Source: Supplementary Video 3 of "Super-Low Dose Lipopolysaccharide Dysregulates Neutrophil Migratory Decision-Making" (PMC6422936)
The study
The authors place neutrophil-like cells in a microfluidic chip between two competing chemoattractants and ask whether earlier overnight exposure to different doses of bacterial lipopolysaccharide (LPS) affects how they migrate.

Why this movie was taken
It is the high-dose condition, dHL-60 cells (HL-60 differentiated with DMSO) treated overnight with 100 ng/mL LPS. Cells are loaded in the central vertical channel. Narrow 10 × 10 µm migration channels about 900 µm long, joined by ladder-like maze rungs, lead to a reservoir on each side: left, fMLP (10 nM, end-target signal); right, LTB4 (100 nM, intermediary inflammatory signal). Blue is Hoechst-stained cells; green and red are fluorescent dextrans showing the fMLP and LTB4 sides; grey is bright-field. 10x objective, fibronectin-coated device, one image every 2.5 min for 5 h; printed clock in h:min. Scale bar 500 µm.

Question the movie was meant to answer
Do the cells leave the central channel, and if so, where do they go, by what paths, and how do the two sides compare over time?

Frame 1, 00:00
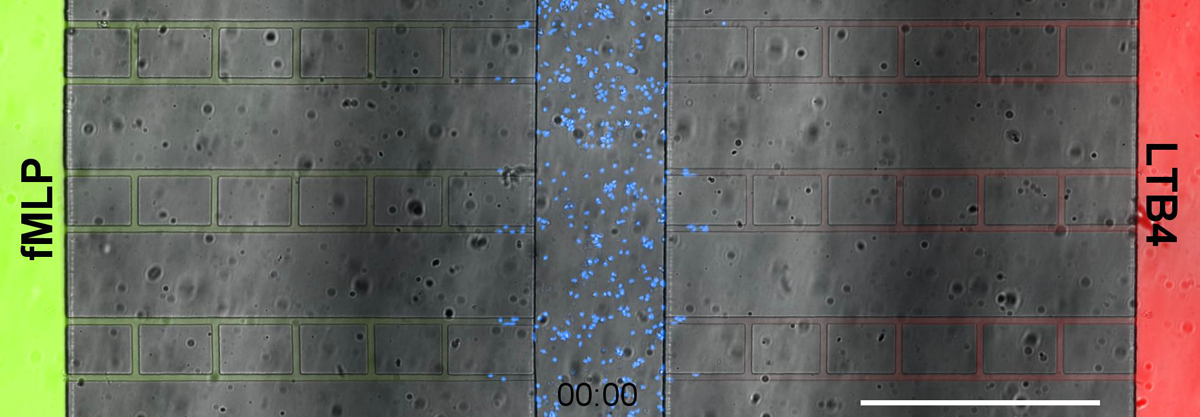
The system is a population of neutrophil-like dHL-60 cells that must choose between two attractants after a night in high-dose LPS. Neutrophils normally read fMLP, a bacterial product, through FPR1, and LTB4, a relay signal from other leukocytes, through BLT1. Both receptors act through Gi to build actin at the front while myosin contracts the rear. In other work, end-target signals such as fMLP usually override intermediary ones such as LTB4, through p38 MAPK opposing PI3K signalling. LPS acts through TLR4, and prolonged exposure could prime the cells, change their receptor balance or blunt their motility; the movie tests which behaviour results.

At time zero most Hoechst-stained cells are still in the central channel, singly or in small clusters, which suggests some cell-cell adhesion or simply uneven loading. A few already sit in the mouths of the migration channels on both sides, within roughly 100 µm or so of the entrance, with somewhat more toward fMLP. Loading flow could have pushed them there, so they are not yet evidence of preference. The dextrans already extend into both ladders and fade toward the centre, so opposing gradients are probably forming, although dextran only approximates the smaller attractants. The distal channels and both reservoirs show no obvious cells.

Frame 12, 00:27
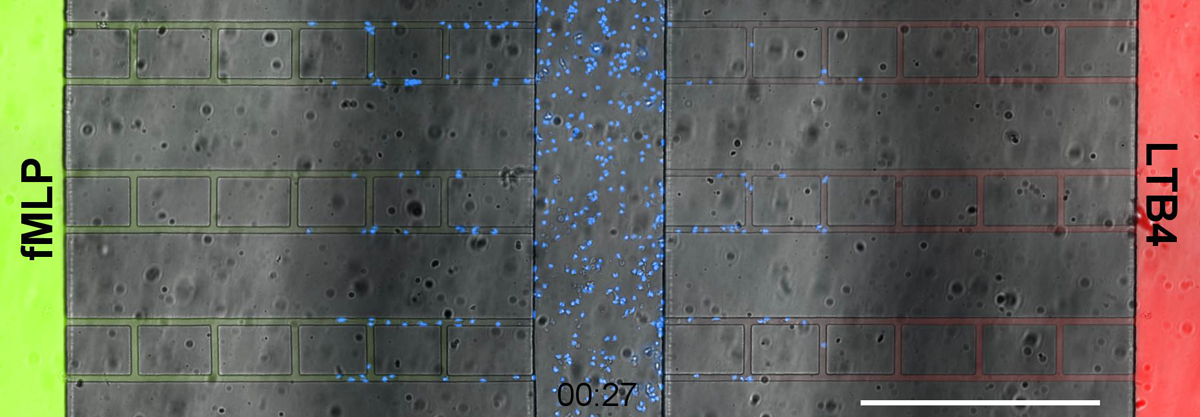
The dHL-60 cells are leaving the central channel in both directions, so overnight high-dose LPS has not abolished motility or blocked responses to either side. Cells advance step by step at differing speeds, with leaders about 400-470 µm out, or roughly 15 µm/min. Some turn into cross-rungs. Together this points to active crawling, probably by Gi-driven actin protrusion at the front and myosin contraction behind, rather than residual loading flow.

More cells occupy the fMLP ladders, about 55 against 33, and they are also further along: about half are beyond 240 µm, against a third on the LTB4 side, where a single leader is near 410 µm and the next group near 335 µm. The early bias is therefore mainly in how many enter, with a modest lead in progress. That fits fMLP dominance, but the initial excess near fMLP contributes.

Cells in the fMLP ladders bunch near the rung junctions, probably while polarity resolves between branches. Most cells remain in the central channel, where the clusters have loosened and many cells now line the walls. None has reached a reservoir.

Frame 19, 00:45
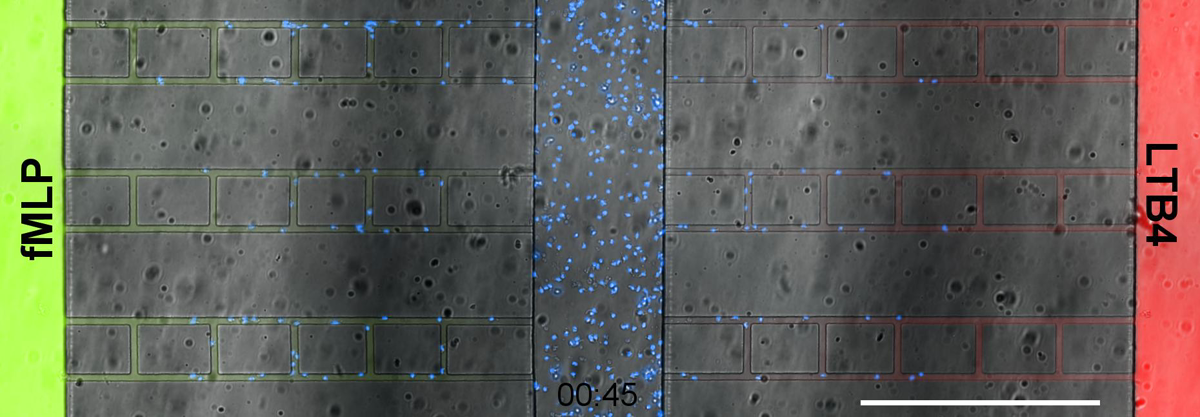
The dHL-60 cells that have entered the ladders keep crawling outward, and those heading for fMLP are extending their lead. The fMLP leaders have moved from about 475 to 700-780 µm, roughly 15 µm/min or slightly faster, while the foremost LTB4 cells have gone from about 410 to 580 µm, nearer 10 µm/min. A few leaders are a small sample. FPR1 signalling may be sustaining more persistent polarity than BLT1, but gradient steepness and dose differ too.

Roughly one and a half times as many cells still occupy the fMLP side. Its inner channels have thinned as the early wave moved on, suggesting that replacement from the centre is slowing. Most cells remain in the central channel, possibly because opposing signals or LPS leave them less responsive.

Several cells file through a rung on the LTB4 side, where the gradient along their path should be weak, so routes are not strictly direct. No cell has reached a reservoir.

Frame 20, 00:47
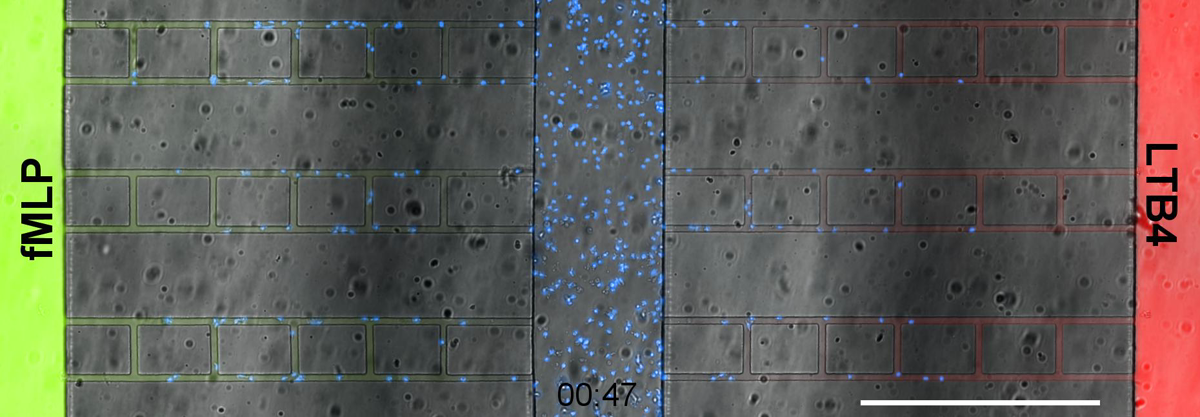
The dHL-60 cells in both ladders are still crawling outward. Over this 2.5-minute step the leaders cover similar ground on each side: about 40-55 µm toward fMLP, to roughly 830 µm at the furthest, and about 45-60 µm toward LTB4, to about 640 µm. That is roughly 17-23 µm/min on both sides, so my earlier suggestion that LTB4 cells crawl more slowly is weakened. Their lag may come from pauses, detours or later entry, and BLT1 may drive motility about as well as FPR1 once a cell is polarised.

Entry toward LTB4 also continues, with extra cells just inside some channels. In the middle ladder's first rung, spread-out cells are now a tight group of three, while others have moved on beyond the junction. The front cell probably slows there as its protrusions sample the branches, though identities are uncertain.

The fMLP side remains more populated, most cells stay central, and no reservoir has been reached.

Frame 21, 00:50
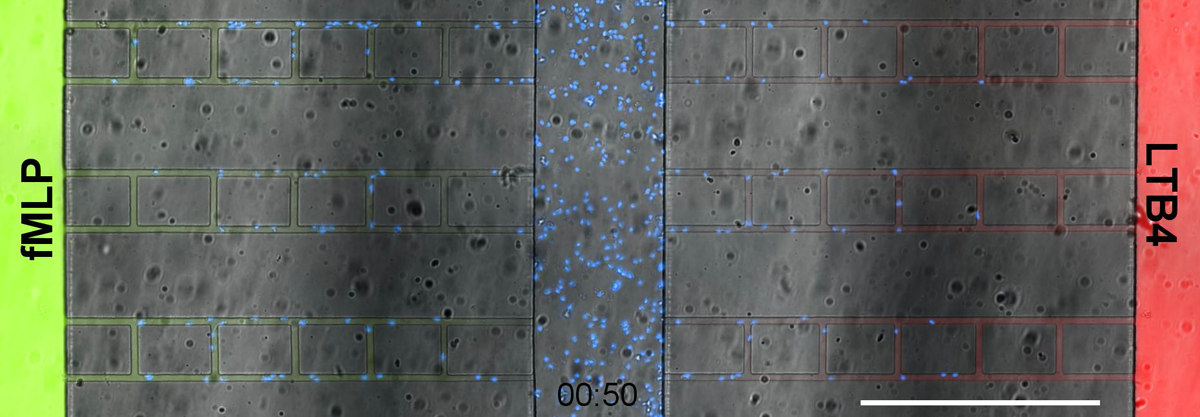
The dHL-60 cells continue to crawl outward on both sides, but turns at branches now cost some leaders forward progress. On the LTB4 side, most advance roughly 20-55 µm, reaching about 660 µm. One front-runner in the middle ladder has turned into a cross-rung. Toward fMLP, two cells that met at the last rung of the top ladder part: one turns up the rung while the other continues along the channel to about 880 µm, some 40 µm further, or roughly 17 µm/min. Neighbours under nearly the same cue can therefore take different branches.

The trio in the middle LTB4 ladder's first rung has broken up: one cell appears to go to one end and two to the other. The attractant gradient should be nearly flat along a rung, so each cell's existing polarity, and perhaps contact with neighbours, probably sets its direction. That makes the grouping look like brief crowding rather than lasting adhesion.

Recruitment also continues, with two cells newly inside that ladder's lower channel. The fMLP side still holds more cells, most remain central, and neither reservoir has been reached.

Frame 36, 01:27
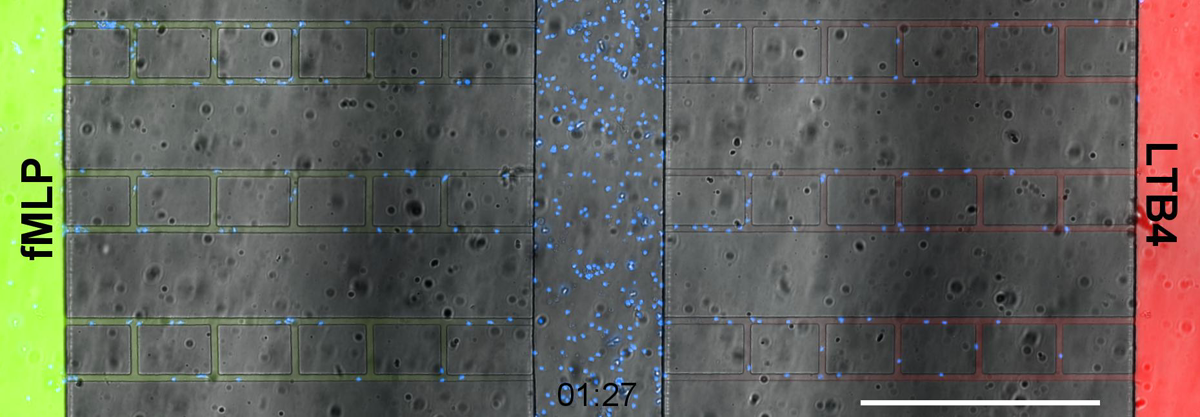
The dHL-60 cells have now completed the journey on both sides, and the fMLP reservoir is receiving far more of them. The first cells reach its edge around 00:57 and are inside by 01:00; by 01:27 about two dozen are scattered within it. Toward LTB4, the first cell reaches the exit around 01:07 and a second by 01:10, and only one or two lie at the boundary at 01:27. Typical steps are similar on the two sides, about 7-8 µm/min, so a lag of only about ten minutes between first arrivals but a large difference in arrivals supports stronger recruitment toward fMLP rather than much faster crawling.

In the uppermost fMLP channel, cells pile up at an object already lodged there at 00:00, between the last rung and the exit. This is a physical obstruction. A few cells still squeeze past, and others occupy the last rung, which offers a way round.

The centre has thinned only modestly, although well over a hundred cells have left it, so more cells are probably arriving along the channel from outside the view. Fresh cells keep entering both ladders, including a file in the middle LTB4 ladder's lower channel. Entry toward fMLP continues below its first-half-hour level.

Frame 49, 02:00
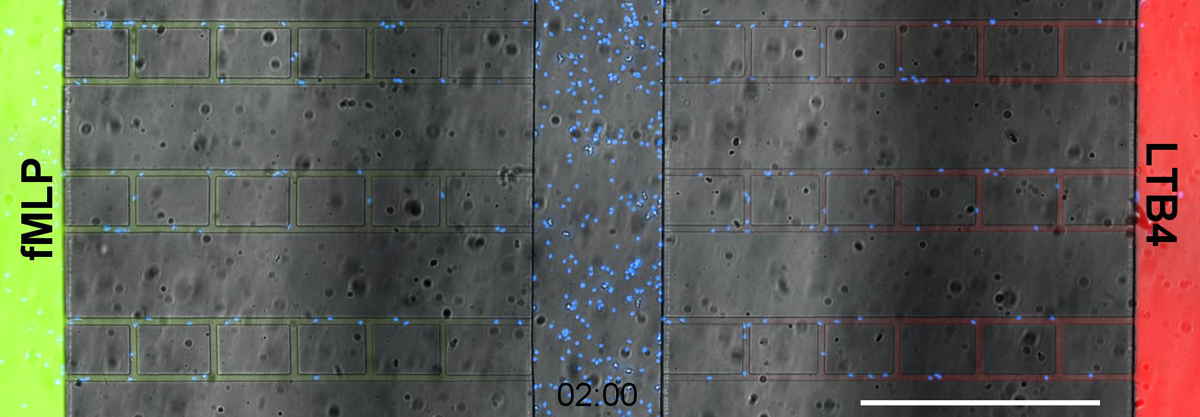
The dHL-60 cells keep draining toward fMLP, while recruitment toward LTB4 has caught up inside the ladders. The fMLP reservoir now holds about four dozen cells against only about three at or just past the LTB4 boundary, yet the two ladders have carried roughly equal numbers since about 01:45. The fMLP count has fallen from a peak of about 85 near 00:57 as cells arrive and fewer replace them; its inner channels are sparse, whereas cells keep filing into the LTB4 channels and several are now in the outer segments. Probably the cells best placed for fMLP have largely left, leaving a pool closer to LTB4: the cells still central lie more along the LTB4 wall.

That central pool is not inert. Small clusters form and loosen within minutes, which suggests brief contact or local leukocyte-derived signals rather than fixed aggregation.

The bunch at the lodged object near the uppermost fMLP exit has persisted throughout, as expected of a fixed obstruction, while cells pass the other exits more freely.

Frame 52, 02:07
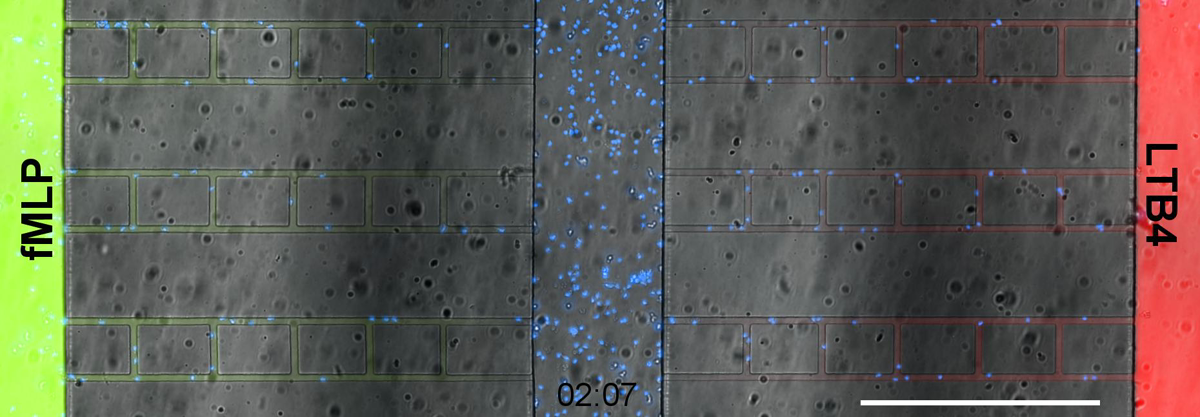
The dHL-60 cells keep migrating, though typical ladder steps have slipped from about 8-9 µm/min in the first hour to 6-7 µm/min, similarly toward both attractants. Some of those still in the central channel gather into a larger patch. Lower in the channel, in its LTB4-side half, a group that was already present at 02:00 shifts and regroups, then reads as a compact patch of perhaps twenty cells. This patch outlasts the brief clusters I described earlier. Neutrophils elsewhere swarm by releasing LTB4 that draws in neighbours (PMC7372224), but adhesion or chance crowding could also explain it.

In the middle LTB4 ladder, one cell crawls along the upper channel at about 17 µm/min, so individual cells still move fast. Others spread through the first rung, apparently crossing from the lower channel, while more wait at its lower junction. In the top ladder, a cell crosses a rung the opposite way, so rung direction is not set by the device as a whole.

Arrivals remain heavily biased toward fMLP, with only a few cells at the LTB4 boundary. The bunch at the lodged object near the uppermost fMLP exit has not cleared.

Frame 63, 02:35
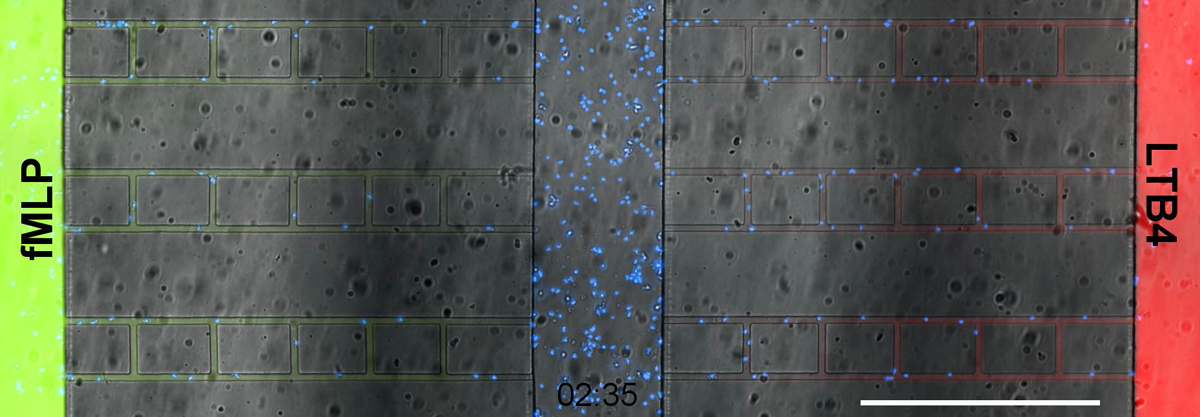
The dHL-60 cells are still leaving the central channel, but the fMLP stream has thinned to about 47 cells in its ladders while the LTB4 ladders hold about 73, one and a half times as many. Fresh cells still sit in the inner part of the lowest fMLP channel, so that response has not ended. The fMLP reservoir remains far fuller, at about four dozen, but has stopped gaining since about 02:00. Only about five cells appear in the LTB4 reservoir, although many occupy its ladder, so cells there may pause, detour or turn back more; cells leaving view could also lower the count.

Crawling is slowing everywhere: typical ladder steps are now 5-6 µm/min on both sides. Falling motility, rather than a side-specific block, may therefore be part of why LTB4 cells are slow to arrive.

The central patch keeps remodelling. It loosens around 02:17 as some cells line up across the channel, then regroups at nearly the same place by the LTB4 wall, ending smaller than at 02:07. A second cluster lower down disperses within about five minutes. This repeated turnover without growth weakens my swarming idea and probably reflects transient adhesion or local signals that fade.

Cells remain crowded at the lodged object near the uppermost fMLP exit.

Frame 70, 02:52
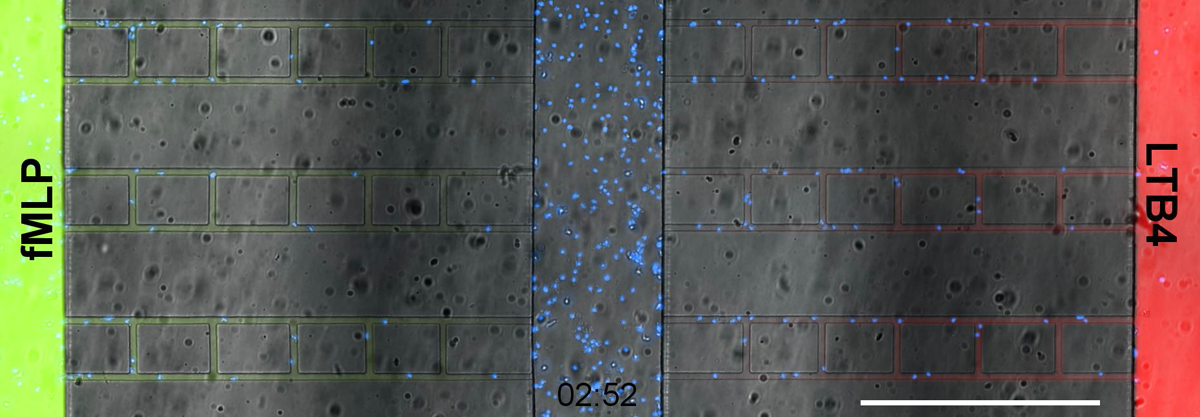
The dHL-60 cells in transit still favour the LTB4 side, whose ladders hold about one and a half times as many cells as the fMLP ladders, but crawling on both sides has roughly halved. Typical steps are now about 4 µm/min, against 8-9 µm/min in the first hour. Fresh cells keep entering: in the lowest LTB4 ladder, a file of about four moves from near the mouth toward the first rung, averaging only about 5 µm/min over the last ten minutes despite some faster single steps. Probably the cells most responsive or closest to fMLP have left, and LTB4 is drawing on those remaining along its wall. The fMLP reservoir still holds far more arrivals than the eight or so on the LTB4 side.

The bunch near the uppermost fMLP exit shrinks by 02:52 as inflow falls, but cells remain against the lodged object.

The central patch is more durable than I described: its apparent loosening around 02:40 coincides with blurred focus. It holds together but shifts about 30 µm along the channel around 02:45. It therefore looks like loosely adherent, still motile cells rather than an expanding swarm; a modest local relay signal remains possible.

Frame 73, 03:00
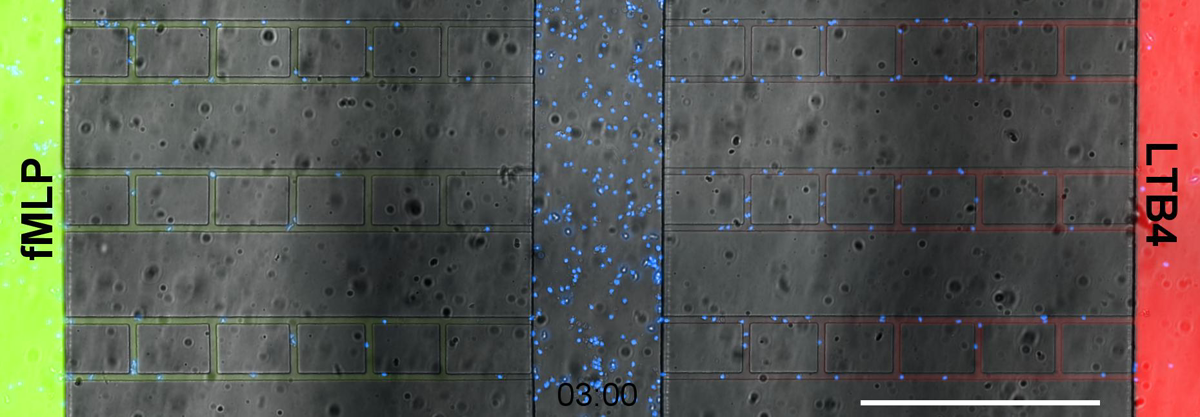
The dHL-60 cells are still being drawn toward LTB4, but progress near the channel mouths is slow and uneven. In the middle LTB4 ladder, one cell closes on another in the lower channel, then the pair advances little behind an occupied first junction while others linger in the rung. In the lowest ladder, one leading cell of the file turns into the rung and another passes on, as the trailing ones barely advance. A cell filling a 10 µm channel may block those behind it. Crawling has slowed on both sides, however, and about a third of ladder cells barely move between frames, so fading motility probably contributes as much as traffic. New cells nevertheless appear at that ladder's mouths.

The inner fMLP channels are nearly empty, although that reservoir remains far fuller.

The central patch splits and shifts about 30-40 µm to the LTB4 wall, joining cells already there and spreading along it. Its cells probably remain motile and loosely adherent, moving collectively toward LTB4, although passive drift is possible.

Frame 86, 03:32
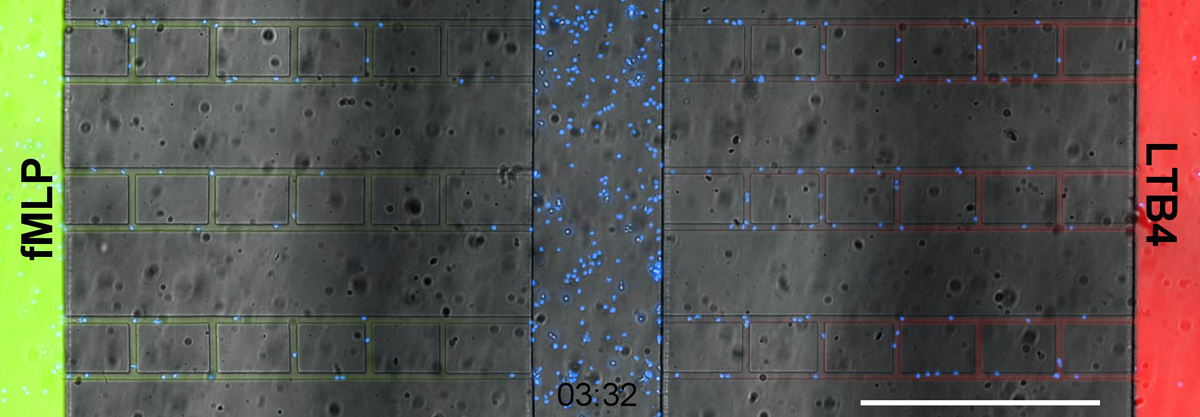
The dHL-60 cells are running down. Typical ladder steps have fallen to 2-3 µm/min on both sides, about a third of the first-hour pace, and nearly half the ladder cells hardly move between frames. Cells in the fMLP reservoir slow too, although no channel confines them, so traffic alone cannot explain it. Spent energy, receptor desensitisation, decaying gradients or light exposure are all possible.

Recruitment toward LTB4 continues weakly, with cells appearing inside the lowest LTB4 ladder's upper channel. In the middle ladder, about three or four collect in the lower channel around the first rung and are still bunched at 03:32, through some mix of local blockage and weak motility. On the fMLP side the inner channels remain sparse, but that reservoir is still far fuller.

The central patch packs against the LTB4 wall by 03:05, then stays there without clear growth. It lies between two ladders, where no channel opens, so its cells have probably moved toward LTB4 and become trapped, adhering to one another. I would therefore drop the idea of continuing collective migration.

Other central cells regroup, including a loose oblique line in mid-channel around 03:27. At least one round, refractile cell nearby never moves, so the remaining pool probably includes non-responsive or dying cells.

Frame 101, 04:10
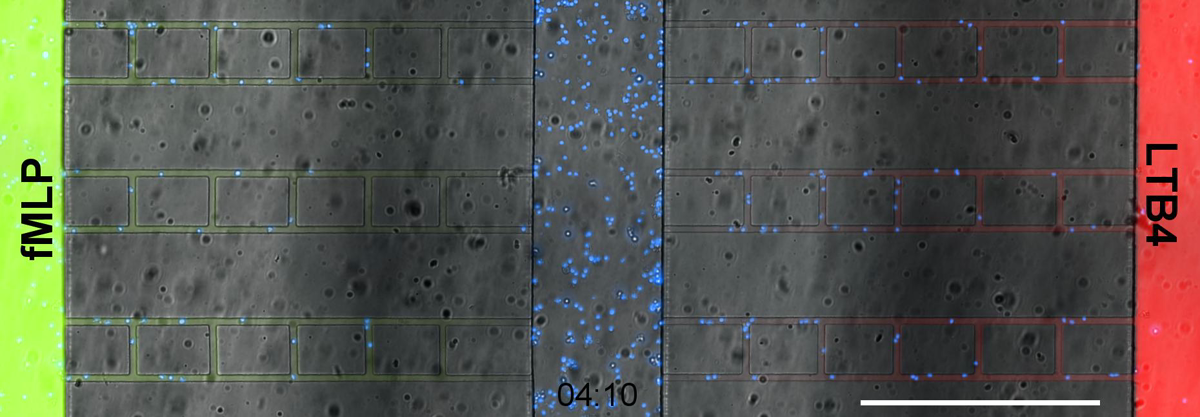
The dHL-60 cells are now slow on both sides, at typical steps of about 2 µm/min, with over half barely moving, and the numbers in the two ladders have hardly changed since about 02:30. In the middle LTB4 ladder, a pair stays at nearly the same place in the first rung although the rung above it is clear for much of the interval, and the cells below it also hold position with open channel ahead. Lost motility therefore explains these stalls better than blockage. Movement has not stopped: in the top ladder, a knot at the first junction builds around 03:40-03:45, then loosens. Only a few cells appear in the LTB4 reservoir.

Several fMLP-side cells also hold position, including a lone one in an otherwise almost empty inner channel. That reservoir remains far fuller but is not filling further. Because both directions fail together, the cause is probably shared by all cells rather than weaker LTB4 sensing.

A compact cluster in the upper central channel tightens at 03:40, disperses by 03:45, partly re-forms around 03:57, then spreads near the LTB4 wall. The remaining pool therefore still contains motile cells, probably responding to brief adhesion or local relay signals, alongside fixed, refractile cells that look unresponsive.

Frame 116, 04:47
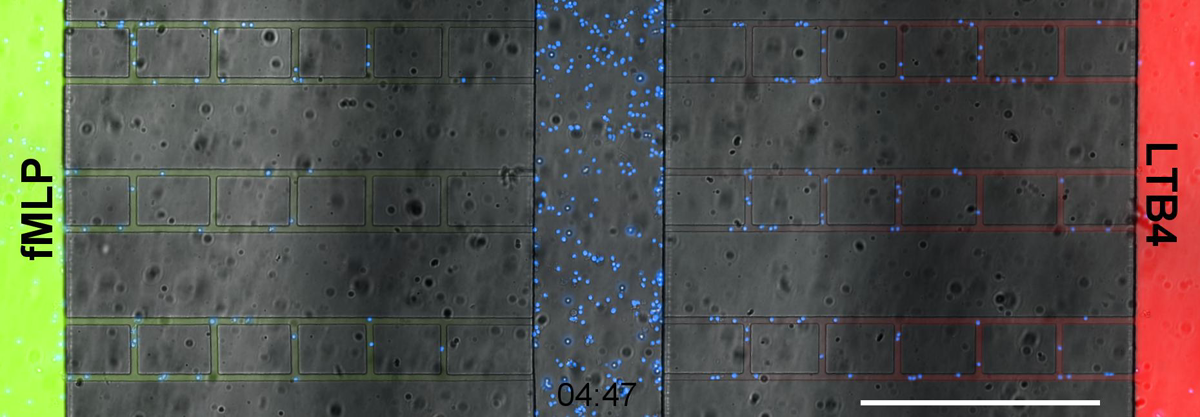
The dHL-60 cells are now mostly stationary: about 70% of ladder cells hardly move between frames, on both sides alike, and neither reservoir gains. In the top LTB4 ladder, a file in the lower channel passes the first junction by about 04:22 and catches up with two or three cells waiting at the next one. By 04:47 the front three sit at that junction, while about four stop 50-90 µm short of it with clear channel ahead. One straggler creeps forward without contact. Stopping in open channel points to failing motility or polarity rather than a jam. The pair in the middle LTB4 ladder's first rung has still not moved on.

In the lowest fMLP ladder, one cell is an exception: it crawls back toward the centre at about 7 µm/min and turns into the innermost rung. This probably reflects a flattened gradient or desensitised FPR1, though LTB4 could also be drawing it back.

In the central channel, the lower groups spread out while refractile cells stay fixed and a cluster persists at the LTB4 wall. The remaining pool still contains some motile cells among many that no longer respond, and the fMLP reservoir remains far fuller.

